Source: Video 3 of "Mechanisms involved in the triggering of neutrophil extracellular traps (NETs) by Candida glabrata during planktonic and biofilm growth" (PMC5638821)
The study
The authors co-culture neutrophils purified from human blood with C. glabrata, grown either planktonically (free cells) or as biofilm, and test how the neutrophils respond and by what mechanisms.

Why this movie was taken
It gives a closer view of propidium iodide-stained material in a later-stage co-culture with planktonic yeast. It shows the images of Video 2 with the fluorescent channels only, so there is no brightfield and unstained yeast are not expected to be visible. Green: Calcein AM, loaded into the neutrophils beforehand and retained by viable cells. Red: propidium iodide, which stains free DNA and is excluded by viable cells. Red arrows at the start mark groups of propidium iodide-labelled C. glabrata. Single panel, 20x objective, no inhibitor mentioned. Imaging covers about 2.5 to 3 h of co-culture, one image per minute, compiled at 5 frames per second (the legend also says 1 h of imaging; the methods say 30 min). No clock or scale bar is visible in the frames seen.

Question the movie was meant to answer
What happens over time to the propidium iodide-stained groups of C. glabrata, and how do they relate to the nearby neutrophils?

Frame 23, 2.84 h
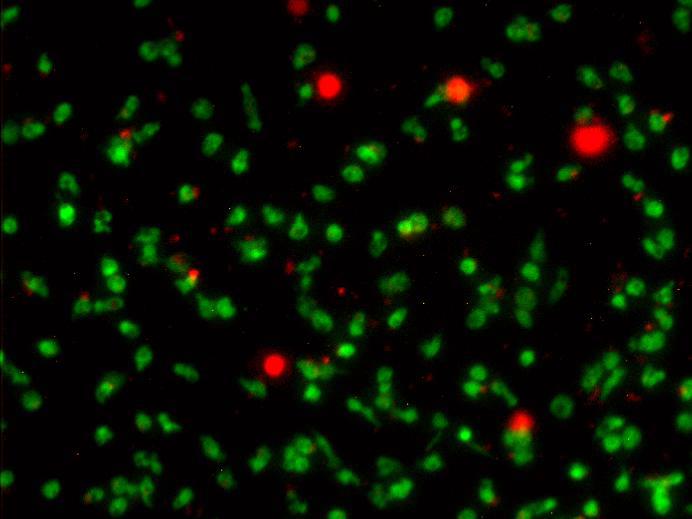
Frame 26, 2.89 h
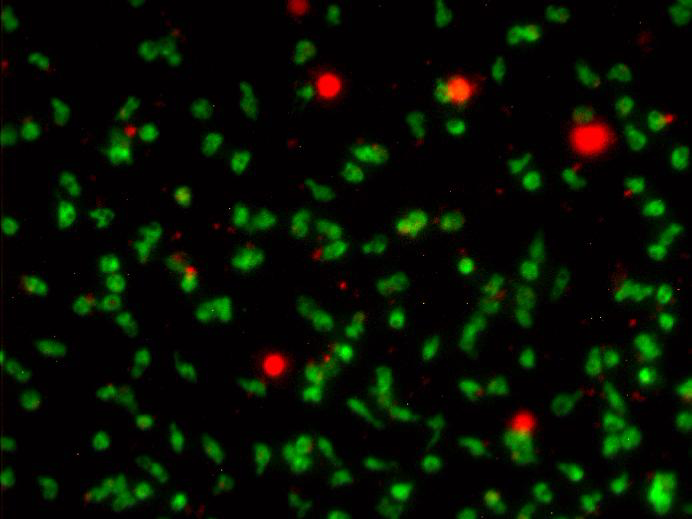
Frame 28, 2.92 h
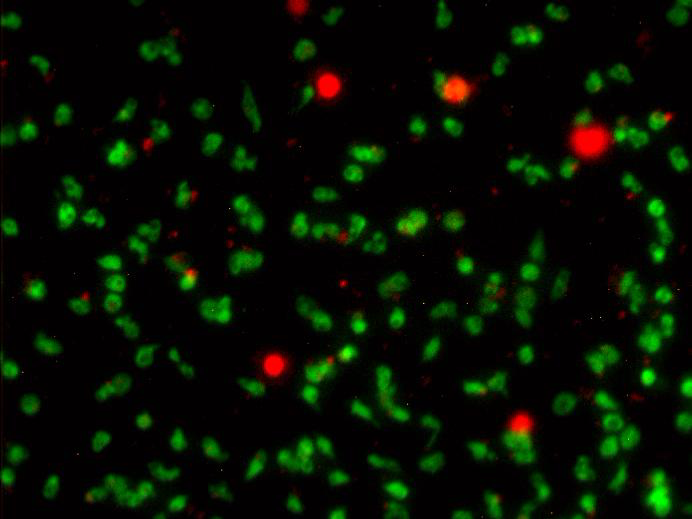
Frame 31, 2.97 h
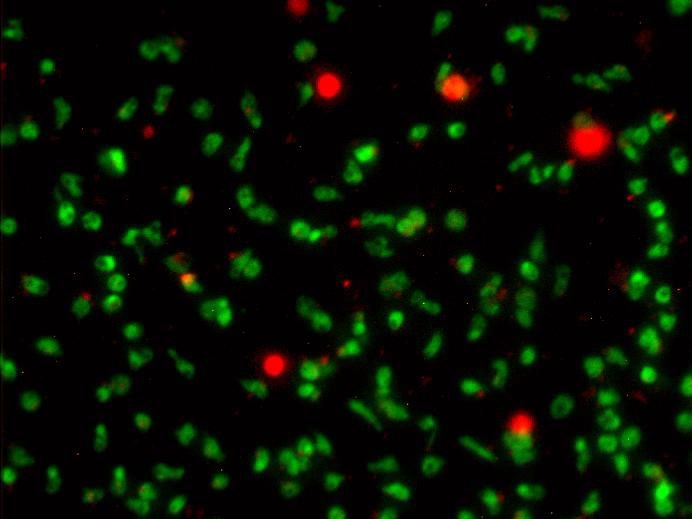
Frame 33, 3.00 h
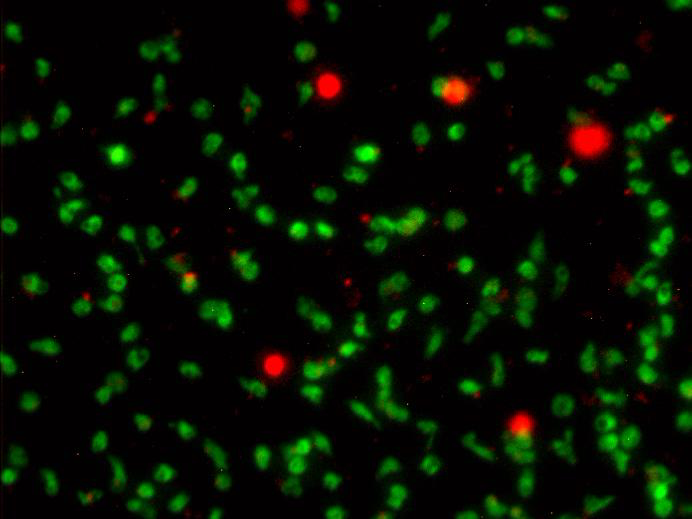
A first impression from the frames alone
Towed yeast clump slides back when its neutrophil loses it, then is caught again within a minute. Frames and earlier tracking: the clump trails a neutrophil by a thin dim calcein tail, a gap opens near frame 31, and the clump moves back by less than half a cell width before being regripped. Inference: backward movement on release suggests a stretched link to a second anchor behind the clump, such as another neutrophil's membrane tether, unstained yeast or a DNA strand too thin to see. A simple loss of grip in viscous medium would leave the clump where it was. This is the clearest release of a tethered group in the movie, and it was not final.

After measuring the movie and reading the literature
Stained yeast clump steps back; release not shown
In one event, a red-stained yeast clump trailing a human neutrophil moved back by less than half a cell width for one minute, but brightfield shows yeast-like texture across the apparent gap, so neither a clean release nor an elastic recoil is shown.

Two things could not be tested: whether the unstained yeast around this clump are attached to it, and whether any elastic force acted. The record is one event in one field at one image per minute.

Human neutrophils crawl among Candida glabrata, and a few yeast groups take up propidium iodide. The first reader saw one such group lose its neutrophil, slide back and be caught again, and inferred recoil from a stretched link to a second anchor.

The backward step is real. Between frames 30 and 31 the clump moves 7.9 px, 0.40 of a cell diameter, almost undoing its previous step. Drift is at most 0.1 px and the nearest linked speck moved about 1 px. The calcein gap is also real: 12.5 px at a low threshold, closing to 1-4 px by frame 33 depending on threshold.

The release is not shown. Video 2 is the same recording with brightfield, two frames offset. In its matching frame, the gap carries yeast-like texture: local contrast 15.3 against 2.7 on empty floor and 13.8 on free yeast, with no break along the clump-to-neutrophil line (seen). So a gap in calcein need not be a gap in contact. Equally, texture does not prove attachment: yeast are dense, and 14% of random cell-free lines would look the same.

The first reader listed unstained yeast as a possible anchor. They do lie behind the clump, near a second neutrophil; that is position only. Small and large rotating patch matching failed to show them moving with the clump, with scores near the null while static yeast matched at 0.85-0.91.

How often do red objects reverse? Counting every speck, 28 of 81 large-step pairs; counting only clump-sized objects with an unambiguous link, 4 of 32, two belonging to this event. The strict count goes against dismissing the step as routine jitter, so recoil is given about 20%. Pulling and pushing by motile neutrophils within a shared yeast mass remains the best explanation (about 60%), with a single cell pushing or pulling at about 15%.

The paper already reports tethered stained groups moving in concert with neutrophils, from this very video, and shows one with a fibre by electron microscopy. It does not mention the backward step. Neutrophil tethers under tension are known (PMC3736131). What is left as new is one backward step of untested cause, of low interest. The lesson is that fluorescence-only frames can make a clump lying among yeast look isolated, towed and released.

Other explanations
1) Elastic recoil of a stretched link to a second anchor behind the clump: about 20%. For: near-exact undoing of the previous step; yeast and a second neutrophil lie behind; strict reversals uncommon (2 of 30 elsewhere). Against: no release shown; no motion of the flank yeast with the clump shown; sampling gives no recoil speed; one event.
2) Active movement by one neutrophil alone, the departing cell's rear pushing or the left cell pulling: about 15%. For: the departing cell goes from hooked (30) to elongated (31), its rear again near the clump at 32-33. Against: no calcein touches the clump at frame 31.
3) DNA strand or unseen membrane thread as the link: about 4%. The SEM shows one fibrillary extension; none is seen here, and it would not be resolved.
4) Drift, compression or splice: about 1%; excluded by checks.

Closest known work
Nearest: PMC5638821 (source, opened): same phenomenon, tethered stained groups moving with neutrophils; only the one-minute backward step is left over. PMC3736131 (opened by keyword): human neutrophil cytonemes tether bacteria and reel them in, with tension when bacteria are substrate-bound; motion is toward the cell, and no recoil on release appears in the passages read. PMC6734394 (opened by keyword): nonlytic exocytosis of Cryptococcus from neutrophils; no towing or recoil in the passages read. Search results only, not opened: PMC7184738, PMC3430864, PMC3808352. Six searches found no paper on backward movement of a towed yeast clump.

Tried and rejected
Drift, splice, repeated frames: rejected for frames 28-33. Threshold-dependent centroid: rejected. Gap as display-threshold effect: rejected, 12.5 px at threshold 15. 'Reversals are common' (28 of 81): withdrawn for clump-sized objects after the strict count, 2 of 30 elsewhere. Common motion of mass and clump: not shown by small or large rotating patches. Videos 1 and 4: not testable.

